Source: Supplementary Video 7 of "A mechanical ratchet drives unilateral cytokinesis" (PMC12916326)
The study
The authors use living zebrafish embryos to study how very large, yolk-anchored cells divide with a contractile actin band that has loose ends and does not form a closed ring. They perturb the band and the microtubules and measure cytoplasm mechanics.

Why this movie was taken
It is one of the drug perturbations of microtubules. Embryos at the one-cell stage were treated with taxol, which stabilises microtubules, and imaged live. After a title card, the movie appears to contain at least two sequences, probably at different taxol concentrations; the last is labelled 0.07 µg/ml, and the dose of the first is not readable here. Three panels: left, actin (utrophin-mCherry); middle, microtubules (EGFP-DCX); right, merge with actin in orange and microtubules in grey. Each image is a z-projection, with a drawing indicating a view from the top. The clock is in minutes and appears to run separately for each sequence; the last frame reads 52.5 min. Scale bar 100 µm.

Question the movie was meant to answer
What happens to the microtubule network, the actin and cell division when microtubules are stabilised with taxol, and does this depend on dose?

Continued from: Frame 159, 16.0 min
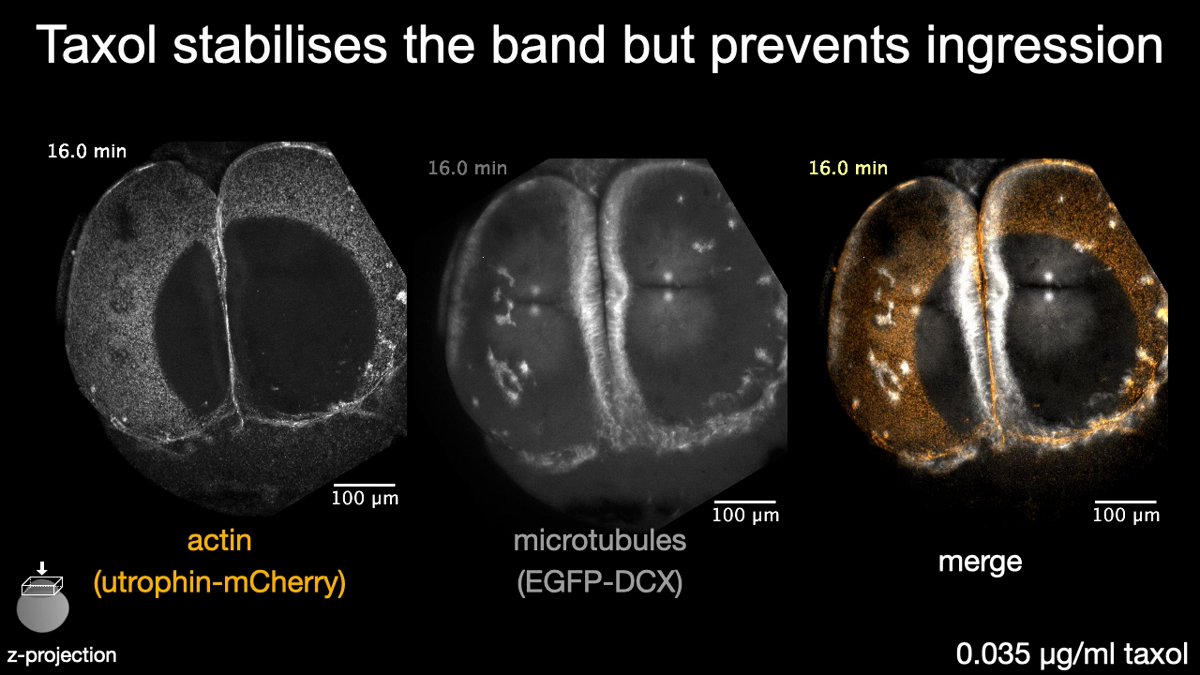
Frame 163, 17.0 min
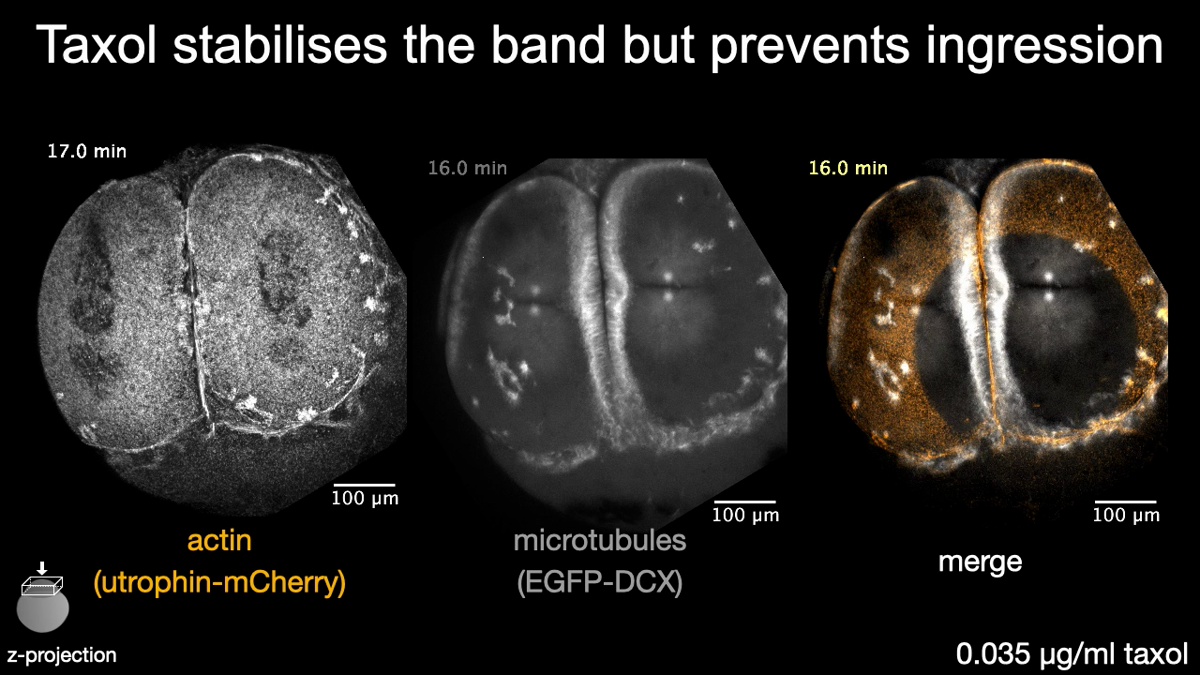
The blastomeres have not lost actin over their domes: utrophin-mCherry now runs across both smooth-edged dark patches, up to the first furrow. Rebuilding so much cortex evenly within a minute is unlikely. The furrow, outline and cortex also jump sideways together by about 50 µm, which points to a reset of the imaged volume rather than cell movement. This supports the earlier reading that the domes had risen above the imaged depth, and it means the sudden change says little about cell shape.

Softer, mottled actin-poor areas remain away from the furrow. One lies near the last position of the anaphase dots, so asters beneath might be locally thinning cortical actin. No band yet marks the second division plane.

The first furrow persists, but its middle now shows dark slits beside the actin line and small actin clumps on its flanks, so the band there is less clearly uniform. Larger actin clumps line one margin, where microtubule clusters had gathered. The microtubule and merge panels still read 16 min, so neither relationship can be tested directly.

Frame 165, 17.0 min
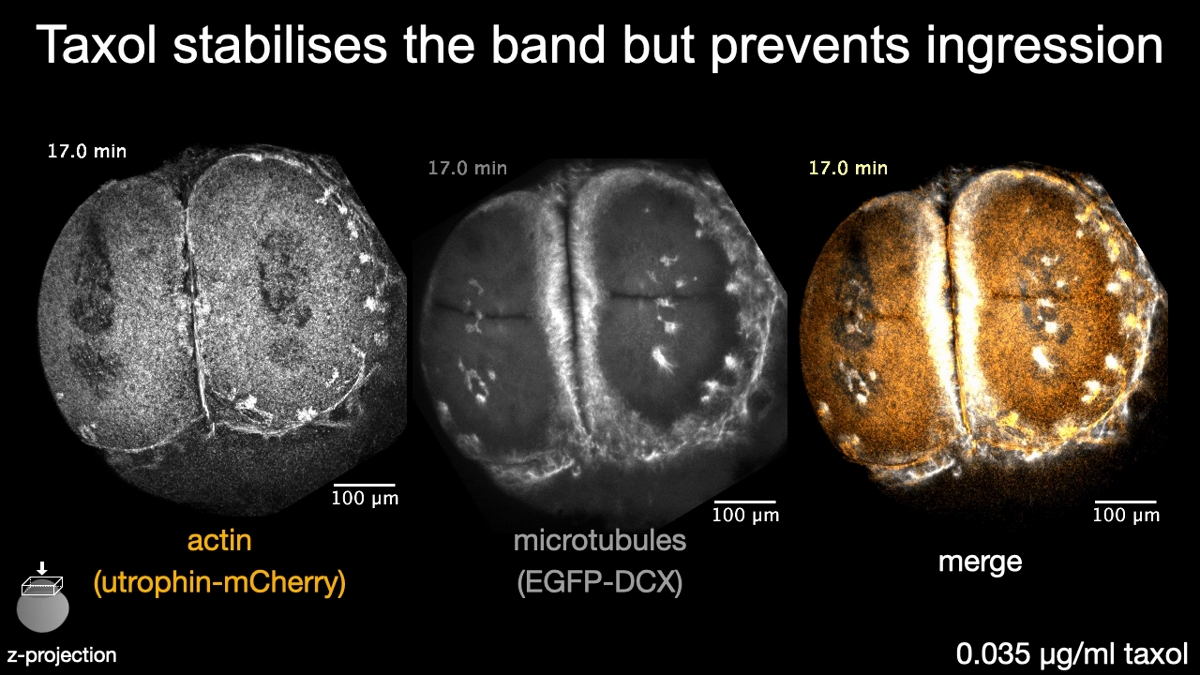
The taxol-treated blastomeres carry microtubule clusters close to their surface, and these relate to actin in two ways. Over the domes, EGFP-DCX clusters sit within mottled patches of low utrophin-mCherry; along one margin, they coincide with actin-rich clumps. My suggestion that asters thin the cortex from below now looks less likely than a link to these clusters, although which came first is unclear. At 16 min the clearer dome had no clusters where its cortex was missing. Clusters appear there with the recovered cortex while the anaphase dots vanish, and this panel makes the same 50 µm jump, so imaging nearer the surface probably explains much of this one-minute change.

Microtubules still densely flank the first furrow, consistent with continued support for the band, though the reset prevents a comparison of their brightness with a minute earlier. The slits beside the actin line lack both markers, suggesting a narrow cleft, but its depth remains unknown. The aster boundary persists perpendicular to it in both halves, still without an actin band for the second division.

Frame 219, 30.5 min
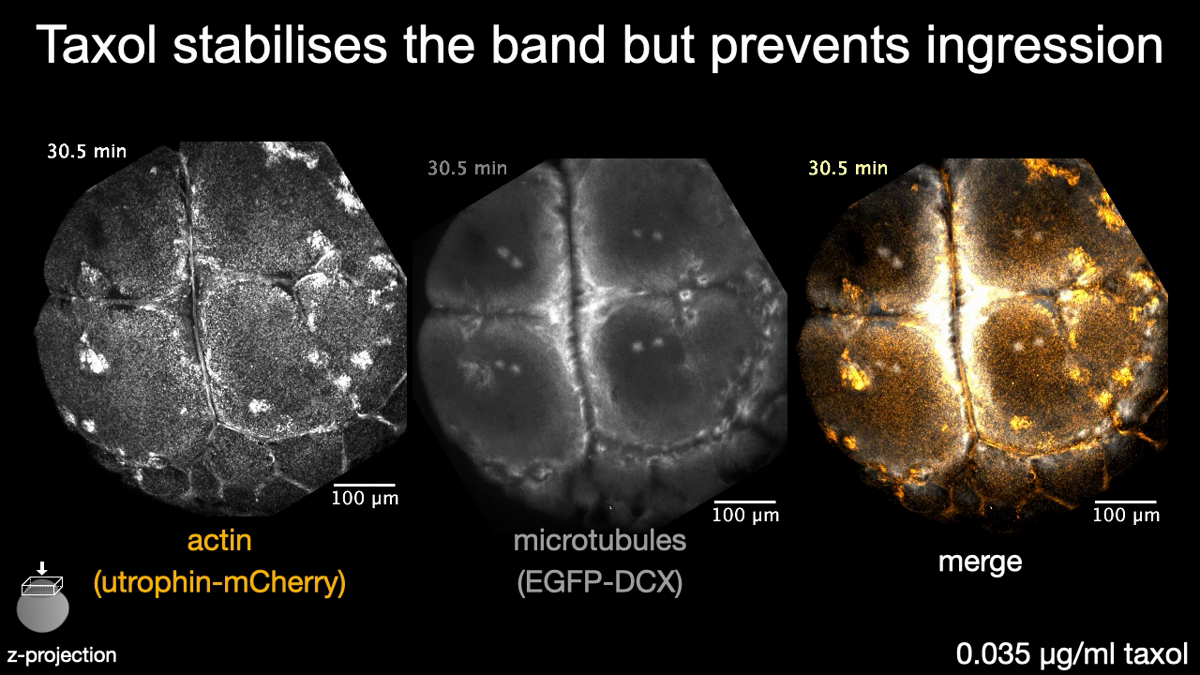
The embryo lays down its second furrows and enters another mitosis, so 0.035 µg/ml taxol still allows repeated cycles of furrow positioning. Along the aster boundary in each half, utrophin-mCherry clears from about 18.5 min, starting at the dome clusters, as it did before the first band formed; actin lines then extend to the first furrow by 30.5 min. EGFP-DCX now brightens where the furrows meet but falls in the blastomere centres. Paired dots in all four probably mark centrosomes or early spindle poles, about 21 min after the previous set.

The dome clusters draw together near the second furrow plane and acquire actin shells, with actin-poor moats around them. Some lines deviate around or branch from them, so taxol-promoted microtubule foci may create extra boundaries that recruit actin. From about 26 min, polygonal actin borders spread beyond the blastoderm margin, perhaps likewise ectopic furrows.

The first band persists between dense microtubules without visibly regressing. Those microtubules stay well over twice the bulk level throughout this interphase, whereas in an untreated embryo of the same study the furrow strip fades soon after mitotic exit, so here taxol probably does prolong it. This supports stabilisation; this view still cannot establish failed deep ingression.

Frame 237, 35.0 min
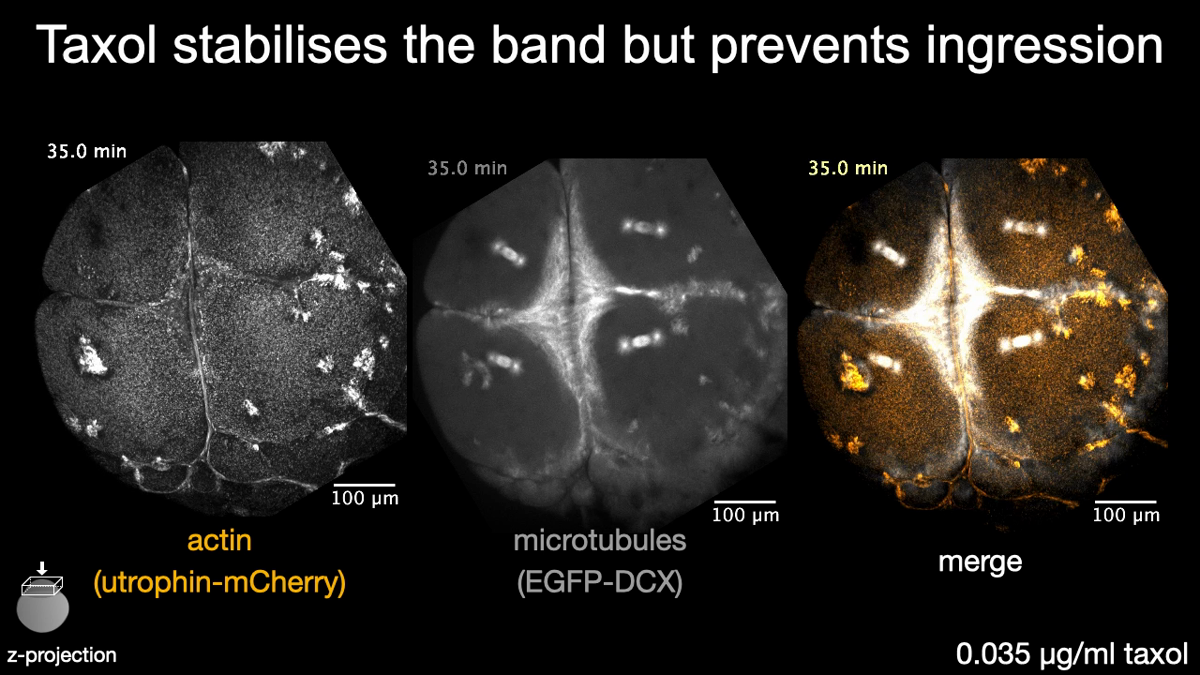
All four blastomeres assemble their third-cycle spindles nearly synchronously, so the taxol-treated embryo still keeps mitotic timing. The EGFP-DCX dots become bars by 32 min and lengthen to about 65–70 µm. By 35 min several show bright poles and a bright middle separated by darker gaps, possibly anaphase chromosomes moving apart. The axes have turned roughly 90° from the previous spindles, as in normal zebrafish cleavage.

Microtubules clear from the blastomere interiors but not from the furrows, where they condense into a sharp-edged star with fibres crowding the first band. Local protection from mitotic disassembly, helped by taxol, would explain this.

The first actin band stays continuous but thin, and its dark groove narrows. In one half, much of the second furrow's actin line and groove gives way to a microtubule-rich strip, and some marginal polygon borders fade or merge. These shallow folds are probably relaxing, the first visible hint of failed ingression, though depth remains unseen.

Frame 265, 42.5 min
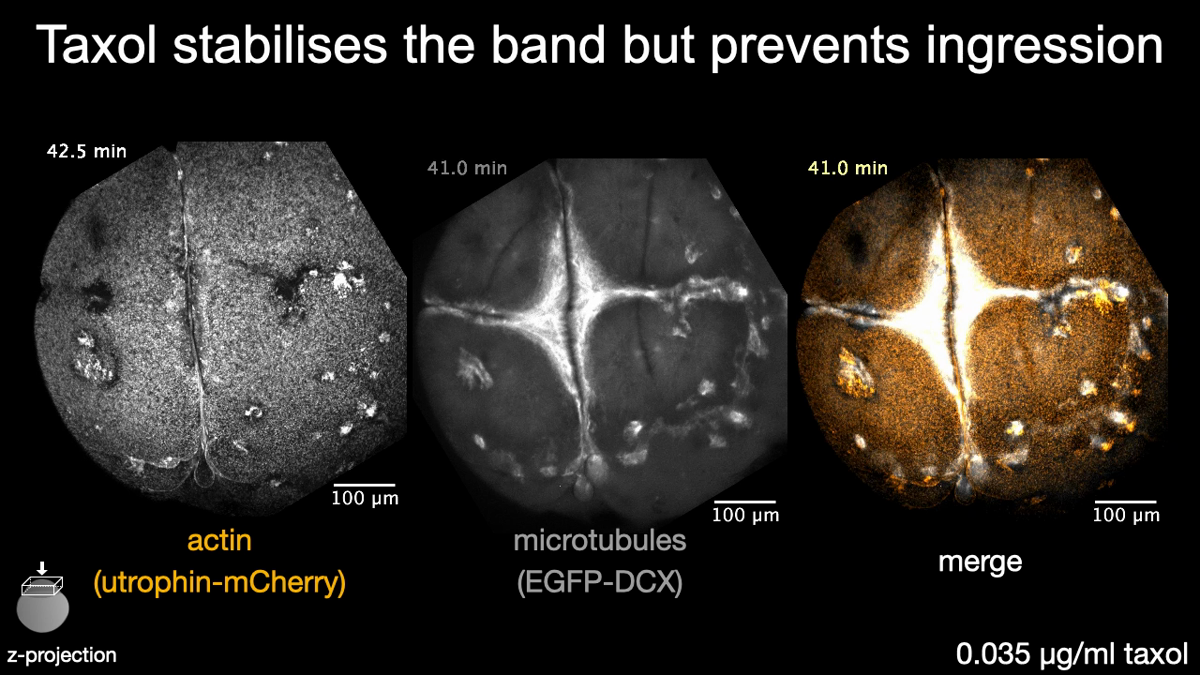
All four blastomeres exit the third mitosis and mark out new division planes, but their second furrows lose actin, so division signalling outlasts furrow maintenance. By 38 min the spindles have given way to paired dots, about 22–23 min after the comparable stage last cycle, and by 42.5 min these have faded. EGFP-DCX rises modestly in the interiors, and in at least three blastomeres a new microtubule-poor line, probably an aster boundary, appears from about 39.5 min and runs roughly parallel to the first furrow.

In the half where the second furrow's actin line still stood, it breaks up from 38 min, leaving actin-poor strips and holes by 42.5 min, while the outer notch softens. This strengthens the case for regression, although flattening of the blastomeres after mitosis could contribute. Marginal polygons also fade.

The first band survives as thin strands beside dark slits within a dense, persistent microtubule star. Its groove is more distinct in EGFP-DCX, so it has not simply relaxed. A network that fails to soften could both anchor the band and resist ingression, but depth and stiffness are not visible here.

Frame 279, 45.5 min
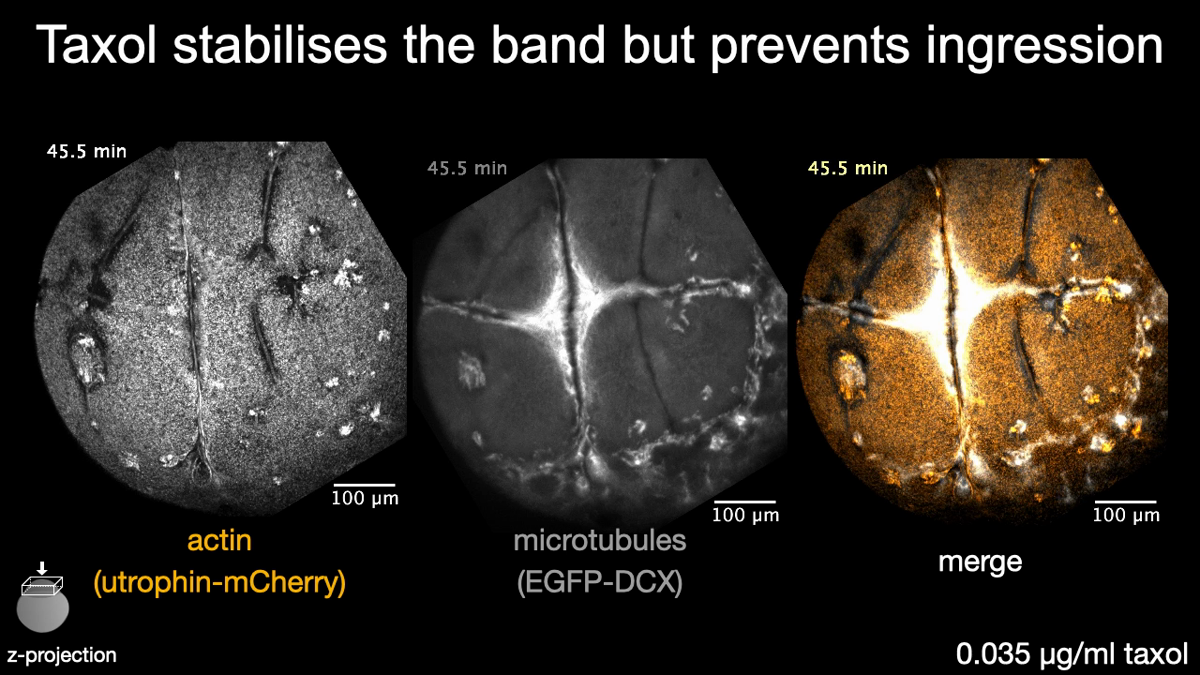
All four blastomeres appear to turn the new aster boundaries into cortical division sites, so a third round of furrow positioning works under 0.035 µg/ml taxol even as the second furrows lose actin. The microtubule-poor lines came first, by 41 min. Utrophin-mCherry then clears along them, clearly by 44 min, and in the two better-imaged blastomeres a thin actin line lies within the cleared strip by 45.5 min. This repeats the first band's sequence, as expected if a midzone signal rearranges the cortex, by local flow or disassembly, while the band forms.

In one blastomere the clearing starts as a short mid-cell segment and lengthens from about 70 to 120 µm in 1.5 min. In the fourth, it seems to run through the moat around a dome cluster, so this focus may be captured by the division plane.

The microtubule star and first band persist, while EGFP-DCX extends as a brighter mesh along the margin. Nothing here shows whether the new furrows ingress.

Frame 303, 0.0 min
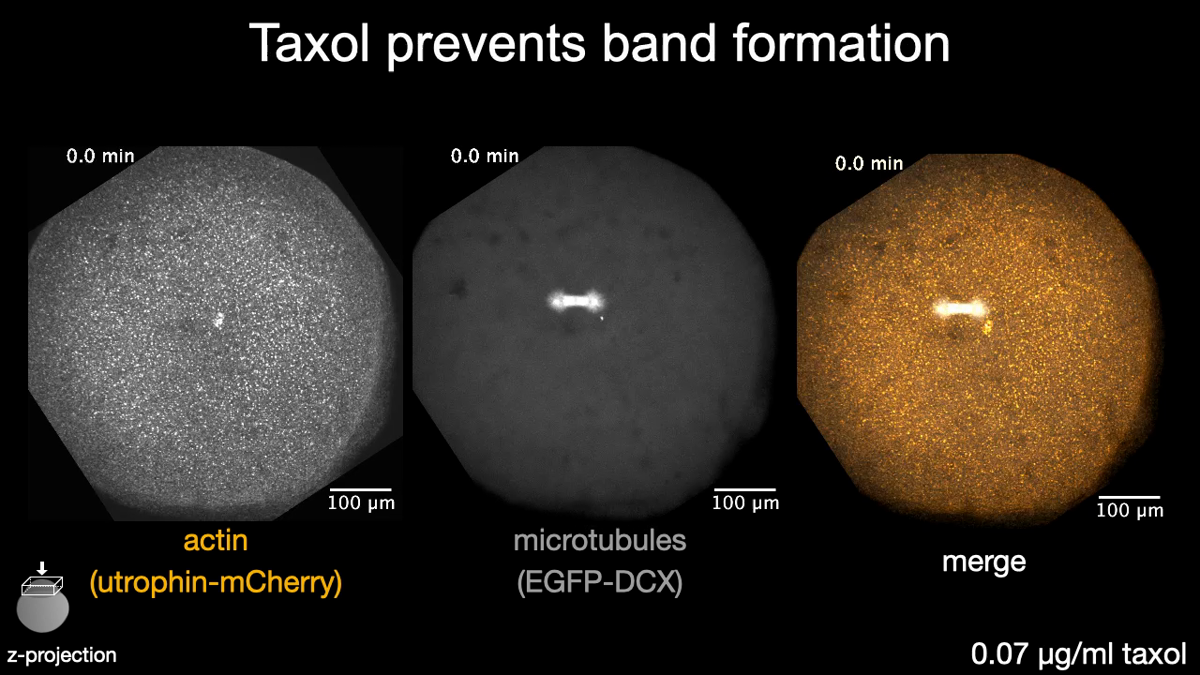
This is a new embryo at 0.07 µg/ml, caught earlier than the first: an undivided cell in its first mitosis, so the two should be compared by stage, not by clock. EGFP-DCX concentrates in one compact, bipolar spindle about 60 µm between poles, with fuzzy astral signal at its ends and a low, even level elsewhere. The doubled dose therefore has not prevented bipolar spindle assembly, and no extensive interphase network or ectopic cluster is visible yet. The spindle is probably in metaphase or early anaphase; without a chromosome marker these are hard to separate.

Utrophin-mCherry shows evenly speckled cortex, with no band or clearing, as expected before anaphase asters signal to it. A small actin clump beside one pole, with a tiny EGFP-DCX dot, may be a polar body. A normal furrow would cross the spindle's middle at right angles, so whether asters meet there will test the new heading.

The 0.035 µg/ml sequence ended at 45.5 min with its first band intact and deep ingression unresolved.

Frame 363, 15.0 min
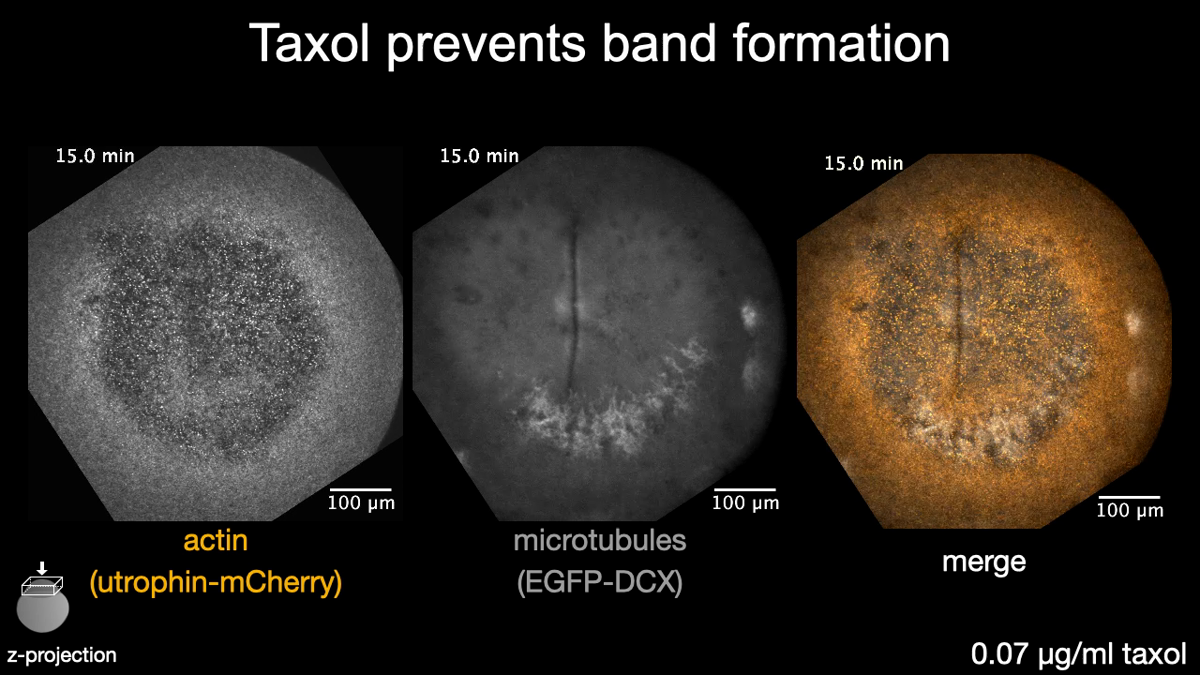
The first division now stops short of its actin band at 0.07 µg/ml taxol, although the cell exits mitosis and sets out a midplane. By 4.5 min the spindle has given way to two dots with spreading asters. By 7.5 min EGFP-DCX shows the asters meeting at a sharp microtubule-poor line, perpendicular to the old spindle and later about 300 µm long. Aster spacing therefore survives; the failure probably lies downstream, in signalling to the cortex or in recruiting and supporting actin.

Utrophin-mCherry instead dims from a patch beside the midplane at 6–7.5 min, joined by scattered patches at 9 min, and by 12 min a broad disc roughly matches the aster footprint. Puncta persist inside it, so the cortex may be reorganised rather than lost, although doming could contribute.

Ectopic microtubule clusters appear by 4.5 min well ahead of the aster front, so they are probably nucleated away from the centrosomes, and the asters then grow up to them. The front advances by about 20 µm per minute until 7.5 min, then stalls about 210 µm from the midplane by 10.5–12 min, leaving a microtubule-poor margin, unlike at 0.035 µg/ml. The clusters may divert tubulin. Two bright bodies near one margin, from about 9 min, lie outside both asters and are more likely further ectopic foci than centrosomes, so they do not show that the cycle continues.

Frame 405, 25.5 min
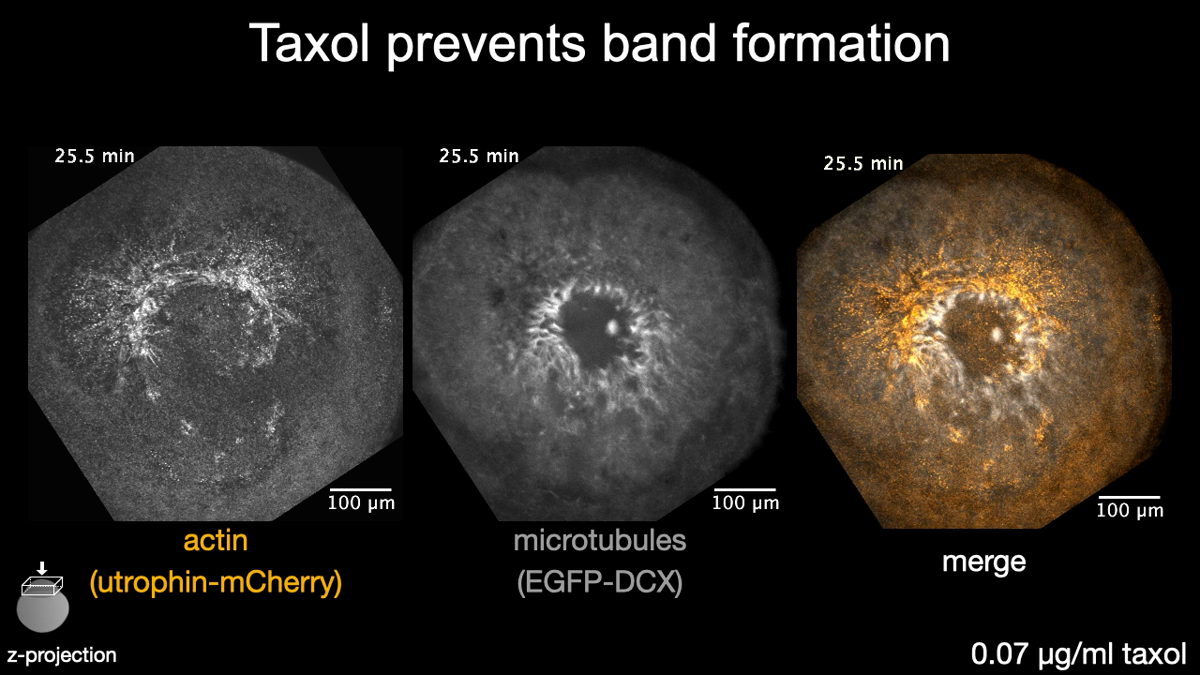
At 0.07 µg/ml the cell still makes no straight band. It dismantles its first division plane and gathers actin around a new centre instead. Between 16.5 and 21 min the microtubule-poor midplane and ectopic cluster arc fade together, so even taxol-promoted clusters turn over.

Over the same minutes, actin puncta coarsen and, by 21 min, condense into a curved belt on the side away from the former cluster arc, suggesting that the cortex can still contract or flow without a midplane to align it. The belt then stays about 100 µm from the new centre.

EGFP-DCX streaks appear beside the fading midplane by about 19.5 min and form a radial pattern around the new centre by 22.5 min. A microtubule-poor hole then opens in their middle, and by 25.5 min a bright ring of inward-pointing bundles surrounds a cleared zone about 110 µm wide, containing one bright body, possibly a spindle or centrosome. The brightest streaks shift outward as the hole opens, while the arc fades in place. This fits mitotic clearing spreading from the central body better than inward transport of the old clusters, although a surface dip or doming might exaggerate the hole. Actin lies mainly at and outside the ring, with fibres radiating away. The marginal bodies dwindle to one dot and are lost.

